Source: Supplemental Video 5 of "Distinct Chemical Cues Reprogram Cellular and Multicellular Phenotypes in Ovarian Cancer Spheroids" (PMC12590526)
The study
The authors grow human ovarian cancer cells (OVCAR-3) in non-adherent suspension, where they assemble into multicellular spheroids. Solid spheroids are called moruloids; hollow ones, with a central fluid-filled lumen surrounded by cells, are called blastuloids. The authors change the chemistry of the medium and film the spheroids.

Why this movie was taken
It is part of the tests of environmental pH. Live fluorescence imaging at 37 °C; the green signal is most likely cytoplasmic GFP, expressed constitutively by the cells, so it shows cell bodies and not a pH or calcium readout. Blastuloids had well-formed lumens before the experiment. Two panels show the same spheroids: left, without CO2 supply, which raises the medium to about pH 8.5; right, the later period with CO2 restored, about pH 7.4. Each panel has its own clock starting at 0 min; frames run to 190 min, about 10 min apart. Scale bars 100 µm. Labels at the bottom of each panel name the condition in the authors' own interpretive words.

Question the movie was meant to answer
Does the medium's pH affect the overall form and lumen of the spheroids, and if so, how and over what time in each condition?

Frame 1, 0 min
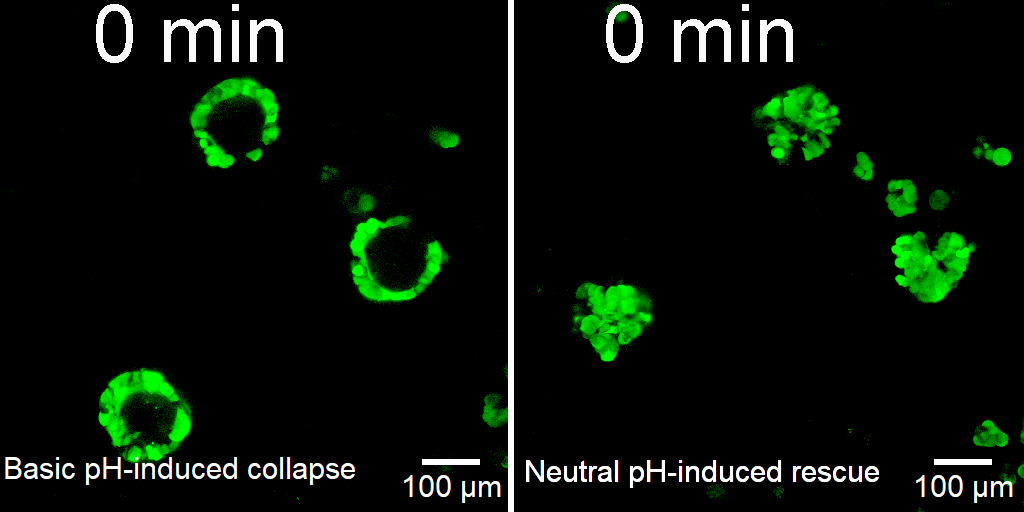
Each blastuloid is a small epithelial vessel: OVCAR-3 cells hold one another through cell-cell junctions and enclose a fluid-filled lumen. Keeping it open should require a reasonably sealed wall, ion transport that draws water inward, and a balance between lumen pressure and cell contractility. Earlier work on ovarian cancer spheroids also implicates a basement membrane-like matrix coat in maintaining the hollow form. Bicarbonate-buffered medium turns alkaline as CO2 escapes, so the experiment asks whether this architecture depends on pH, and whether restoring CO2 can rebuild it.

At the start of the alkaline period, three blastuloids are still inflated, about 150 µm across, with cells packed into a wall roughly one to two cells thick around a broad, dark lumen. Their cytoplasmic GFP merges between tightly apposed neighbours. Gaps in the wall may be real openings, or weakly expressing cells or cells outside the optical section.

The restored-CO2 clock begins later, with the same spheroids already compact and their large lumens lost. Their cells now stand out as rounded, separate bodies divided by dark clefts, suggesting weakened cohesion as well as lost lumen volume. The cells remain clustered and retain GFP, so many are probably intact and potentially able to recover.

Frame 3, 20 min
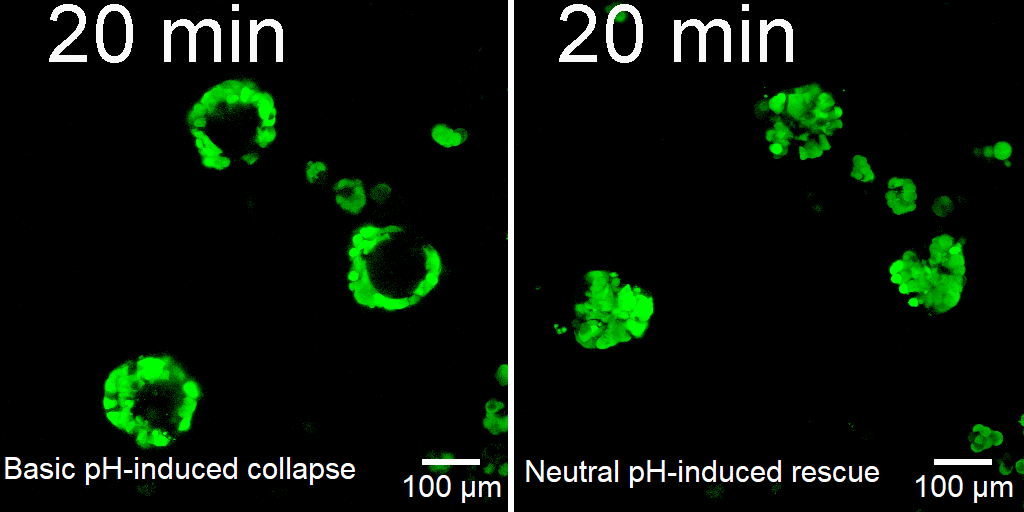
The blastuloids withstand the first 20 minutes without CO2: all three keep broad lumens and their full outer diameters of about 155–165 µm, so the walls have not lost their ability to hold the lumen open. The uppermost gives a little, its lumen narrowing from about 100 to 90 µm as its wall looks thicker, while the middle one hardly changes. Slight fluid loss could do this, or cells tilting into the optical section. The rounded cells along one side of the middle blastuloid were already there at 0 min. The dark radial clefts in the lowest one's wall look clearer only as that spheroid itself shifts, so neither yet shows that alkaline medium is loosening cell-cell adhesion. The delay probably includes the time CO2 takes to leave the medium and raise its pH.

With CO2 restored, the middle and lowest spheroids turn within the first 10 minutes, the lowest enough to change its whole outline, then settle. They remain lobed clusters with no large lumen. Returning toward neutral pH therefore does not reinflate them at once; cells would probably first have to re-adhere and reseal the wall before fluid could accumulate.

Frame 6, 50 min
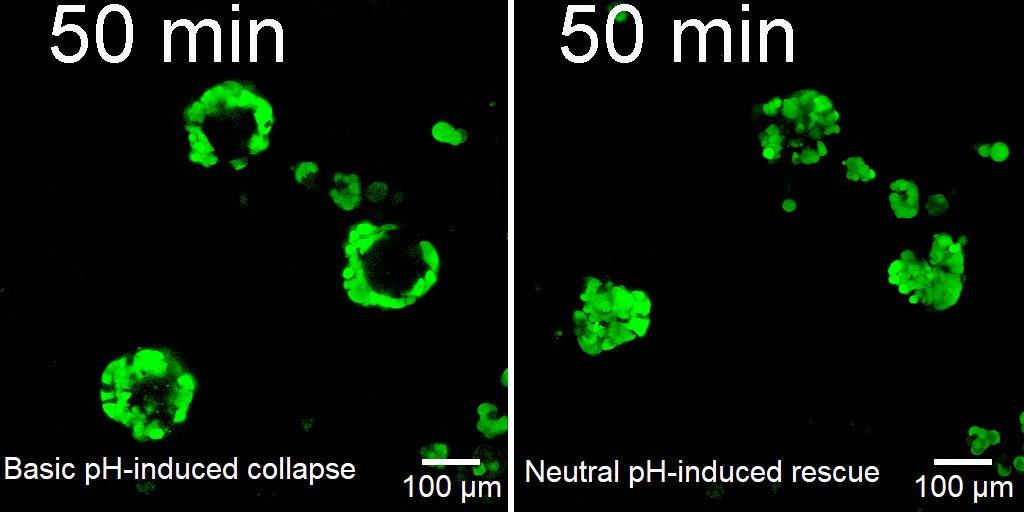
The blastuloids keep their outer size after 50 minutes without CO2, but two lumens are beginning to lose ground. The middle one still holds a cavity just over 100 µm wide. The lowest one's lumen area has fallen by about a fifth since 20 min while its outer diameter stays near 163 µm, so cells and faint bodies are encroaching on the space from within. The uppermost lumen has narrowed to about 85 µm. This could be the first slow loss of fluid, although cells entering the optical section would look similar. The clefts in the lowest wall and the rounded cells along the middle one persist without clearly spreading, so they may be standing features of the wall. The bodies in the lowest lumen could be shed cells, debris or wall cells just out of focus. The medium may still be turning alkaline, or the wall may tolerate the change up to a threshold; without a pH readout, these cannot be separated.

With CO2 restored, the clusters shift only modestly. The uppermost shows more dark space among its cells, its share of the section rising from about a quarter to a third, but no continuous wall encloses it, so this is not yet a rebuilt lumen. Recovery probably requires slow re-adhesion and cell rearrangement.

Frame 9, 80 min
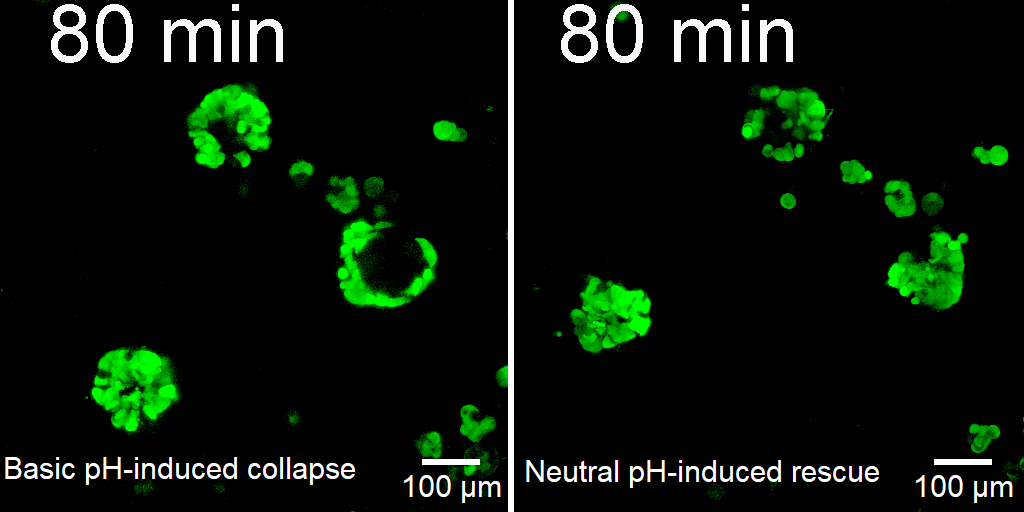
Alkaline medium now overcomes two blastuloids almost together. The lowest spheroid's lumen area drops to about a quarter between 50 and 60 min and is a small irregular space by 70 min, with little further change by 80. The uppermost lumen holds to 60 min, then loses about half its area by 80 as cells along one side bulge inward. Outer diameters fall only modestly, by about a tenth in the lowest, so the walls thicken inward: cells probably recoil and round up as fluid escapes and wall tension drops. Leaking junctions, weaker ion-driven fluid transport or stronger contraction could each do this; GFP cannot separate them. OVCAR-3 blastuloids are also known to change lumen size spontaneously (PMC8358442), so two collapses alone do not prove an effect of pH. The middle blastuloid stays fully inflated beside them, so spheroids differ in tolerance under the same medium.

With CO2 restored, the uppermost cluster's cells have moved steadily outward since about 50 min around a larger dark centre, possibly early reopening, though gaps remain in its wall. The other two barely change.

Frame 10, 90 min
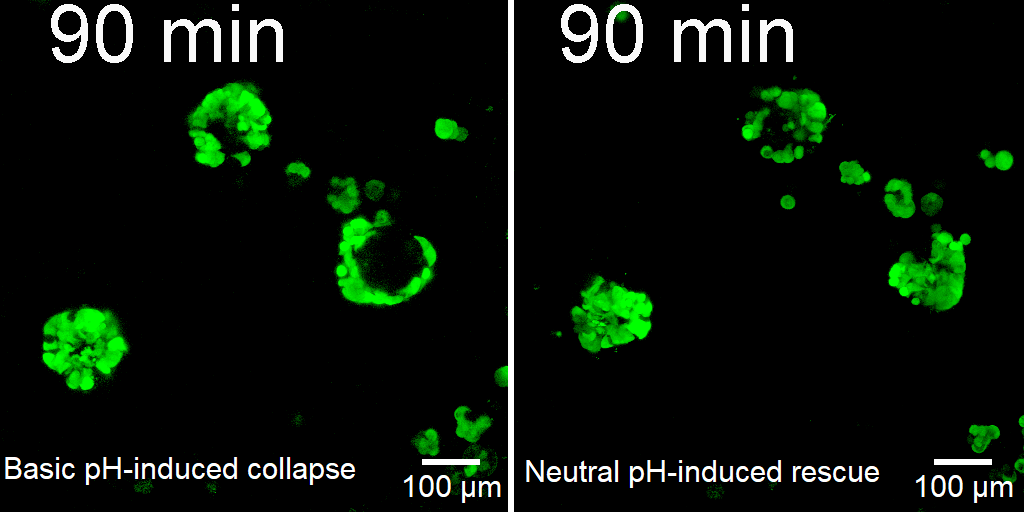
The collapsed blastuloid has lost most of its lumen but not its cohesion. The lowest spheroid drifts about 100 µm in the alkaline medium as one body, with the same cells keeping the same neighbours around a small, irregular remnant of the lumen. Its infilling has therefore nearly stalled, probably because little fluid is left to lose and the cells are already crowded together. Enough adhesion or matrix remains to hold the cluster together, so alkaline pH has not dissociated it. Junctional sealing could still have failed, since a wall can leak while its cells stay attached.

The middle blastuloid keeps its lumen at full width, about 110 µm, behind thin, stretched wall cells. A separate round cell now lies against its shoulder, having come into focus from outside, so this is not retraction of the wall, and the gap beside it is no wider than before. The uppermost spheroid barely changes.

With CO2 restored, the uppermost cluster keeps its darker centre and peripheral cells, consistent with slow reopening, but its wall remains discontinuous. The middle one's small dark space is slightly larger than at the start, too little to call recovery, and the lowest shows no clear change.

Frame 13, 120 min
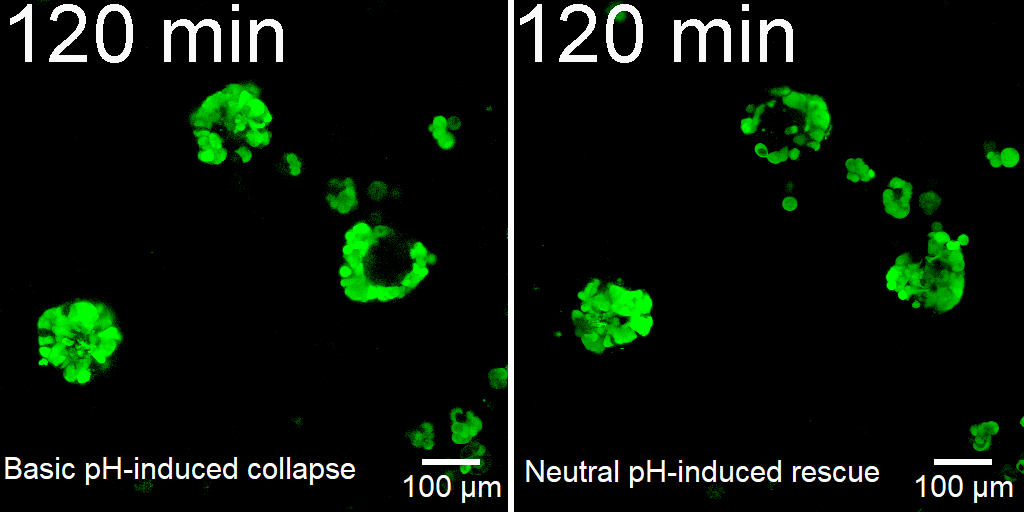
The middle blastuloid, the most tolerant of the three, now starts to give way in alkaline medium, and abruptly. It is still at full width at 100 min and nearly so at 110; then its lumen narrows by about a quarter, to roughly 80 µm, within ten minutes. Cells that had been stretched thin along the far wall shorten, thicken and round up, and one bulges outward. This fits elastic recoil as luminal fluid and wall tension are lost, though active actomyosin contraction could look the same. The gap at its top persists, so leakage there is possible but unproven. The uppermost spheroid's lumen fills further with cells, and the lowest's remnant is nearly closed. Collapse thus reaches all three, the middle one about an hour after the others began, perhaps reflecting differences in wall sealing or matrix.

With CO2 restored, the uppermost cluster's centre clears further, and cells along one side merge into a smoother, more continuous arc. This strengthens the case for reopening through renewed cell contact and spreading, although gaps remain. The middle one now begins to open too: its small dark cleft, present from the start, broadens between 110 and 120 min into a hazy space, probably with cells still lying above or below it. The lowest lacks a clear lumen.

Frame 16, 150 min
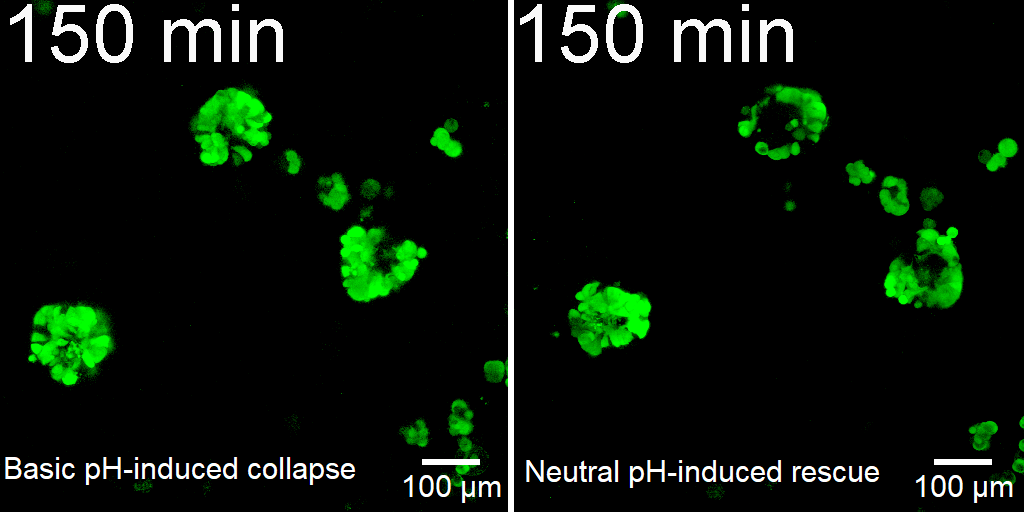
The middle blastuloid now loses its lumen in earnest: after little change to 130 min, its cavity narrows to roughly half its 120-min width by 150 min. Its outer diameter falls only about a tenth, so wall cells shorten and thicken into the space, while hazy signal inside suggests cells entering from above or below. Like the lowest spheroid, it holds for a long time and then empties within tens of minutes, as expected if a seal or fluid pump falls below what the lumen needs; added contraction remains possible. Its cells stay attached throughout. The uppermost lumen is now mostly filled, and the lowest remains compact.

With CO2 restored, the uppermost cluster's cells form a more continuous rim around a clear centre. The middle one's hazy space clears step by step at 130 and 140 min into a rounded cavity, about 55 µm across by 150 min. Steady reopening in a second spheroid strengthens the case for real, if uneven, recovery, probably through re-adhesion and renewed fluid retention. The lowest shows no clear lumen.

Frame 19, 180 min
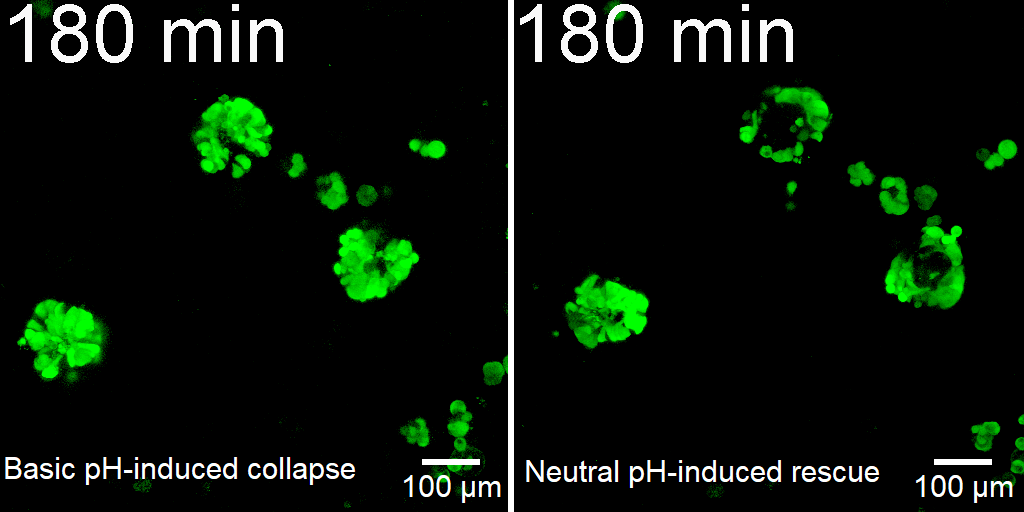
Alkaline collapse is now nearly complete in all three blastuloids. The middle one, the last to yield, has only a small, irregular cleft where its cavity was, because its wall cells keep crowding inward while the outer diameter changes little. In the lowest, wedge-shaped cells point toward a speckled centre like a rosette. A collapsing shell would give this geometry if wall cells kept their places and neighbours, so some of the former architecture probably survives. The uppermost shows more dark clefts from 160 min, but it shifts at the same time, so this need not mean looser adhesion or reopening.

With CO2 restored, the middle spheroid's cavity widens to roughly 60–70 µm within a thinner, more rim-like wall, as expected if fluid is accumulating and stretching the cells. The uppermost holds its open centre, although its rim remains broken on one side, so sealing there is unproven. The lowest shows a small dark gap off-centre, too slight to call a lumen. Recovery remains partial and uneven after three hours.

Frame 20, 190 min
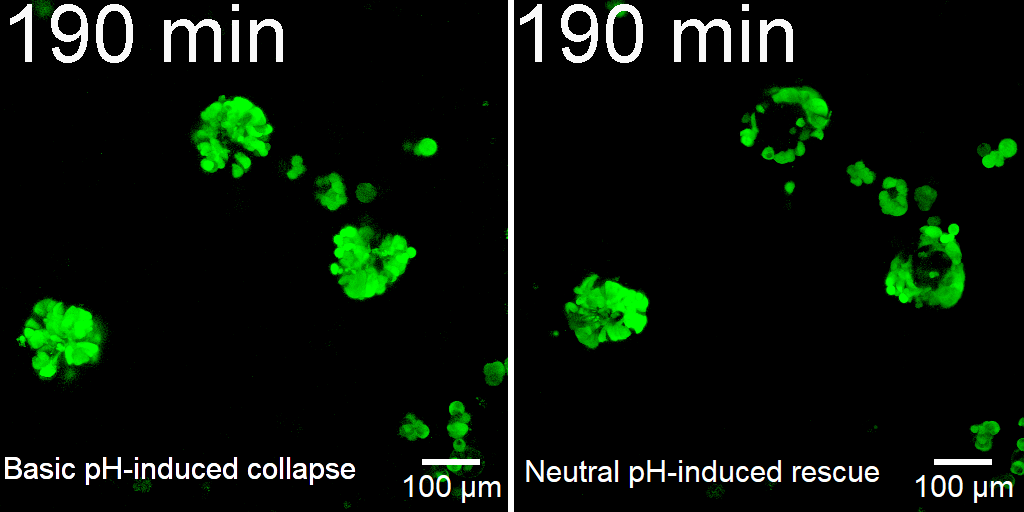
The alkaline blastuloids have settled into a collapsed but cohesive state. In the middle one, the same cells keep their neighbours while the last cleft narrows only slightly, and the other two barely change. With little luminal fluid left, further infilling is probably limited by cell crowding. Cells keep their GFP and stay clustered, so the spheroids have lost their hollow form without falling apart or widespread lysis.

With CO2 restored, the middle spheroid holds its rounded cavity, with a small body still inside, and the uppermost keeps an open centre within a broken rim. The lowest remains compact.

Overall, two lumens failed mainly between 50 and 80 min and the third between 110 and 170 min; none reopened in alkaline medium, and two of three partly reopened over about three hours with CO2. This reversibility argues against irreversible damage as the main cause and fits pH-sensitive junctions, fluid transport or contractility. However, CO2 and bicarbonate changed along with pH, GFP cannot identify the mechanism, and OVCAR-3 blastuloids also change lumen size spontaneously (PMC8358442).

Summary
OVCAR-3 blastuloids are epithelial shells whose cells hold together and enclose fluid, probably kept open by junctional sealing, ion-driven fluid entry and limited contractility. Without CO2, three blastuloids about 155–165 µm across keep their outer size for roughly 50 min, though two lumens already narrow slightly. The lowest then collapses between 50 and 70 min. The uppermost loses half its lumen area between 60 and 80 min and fills slowly to about 150 min. The middle one stays fully inflated to about 100–110 min, drops by a quarter in width within ten minutes, and is a narrow cleft by 170–190 min. Wall cells thicken and crowd inward while the clusters stay cohesive and retain GFP.

With CO2 restored, two of the compact spheroids turn in the first 10 min, and none reinflates at once. From about 50 min, the uppermost's cells move to the periphery around an enlarging dark centre. The middle one's small cleft broadens from about 110–120 min into a rounded cavity, about 55 µm across at 150 min and 65–70 µm by 180 min. The lowest remains compact. Recovery is gradual, partial and uneven after three hours.

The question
Yes: form and lumen change with the medium's condition. Under alkaline conditions all three lumens are almost wholly lost between about 50 and 170 min (compare 0, 50, 80, 120, 150 and 190 min), with outer diameters falling only about 10–15%. Under restored CO2, two of three partly reopen over about 50–190 min (compare 0, 50, 90, 120, 150 and 190 min).

The movie answers clearly for form, but only partly for pH as the cause. CO2 and bicarbonate change too, pH is not measured, and no constant-pH control is shown here. That matters because OVCAR-3 blastuloids change lumen size spontaneously (PMC8358442); in the authors' Supplementary Video 1, a lumen collapses within about 20 min and reopens over several hours. Three collapses within two hours with no reopening favour an effect of the alkaline period without proving it. The authors' pH ~6 movie, in which a blastuloid stays inflated for about 15 h, fits a pH-dependent balance. Their EDTA movie shows a similar short delay and fast collapse when junctions are disrupted, so junction failure is plausible but not shown here. Single optical sections and three spheroids limit the conclusion. The spheroids at the start of recovery closely resemble those at the end of collapse, but the time between panels is not given.

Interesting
1. Tolerance does not predict recovery. The lowest and uppermost fail almost together, yet the uppermost reopens first and the lowest not at all. The lowest collapsed most completely, whereas the other two kept a remnant or cleft, so a residual cavity may seed reopening. Low confidence, with three spheroids. Test: track many spheroids in three dimensions, and stain ZO-1, E-cadherin, laminin and collagen IV in each class.

2. The two recoveries look different. The uppermost clears its centre within a visibly broken rim while its outer diameter stays near 140 µm, so cell rearrangement alone may open it. The middle one opens a rounded cavity in a more continuous wall and its outer diameter grows by about a tenth, as expected if it retains fluid. Moderate confidence in the pattern, low in the mechanism, since cells outside the section could close the gaps. Test: three-dimensional imaging with a luminal dextran leak assay, with ion-transport or myosin inhibitors.

3. The small drop in outer diameter fits a shell losing its fluid while its cell volume stays similar. Removing the starting lumens from spheres of the starting sizes predicts about 140, 141 and 152 µm for the uppermost, middle and lowest; they measure about 139, 135 and 147 µm. The lowest's rosette suggests neighbours are retained. Moderate confidence. Test: measure cell and lumen volumes in three dimensions, and track nuclei through collapse and recovery.

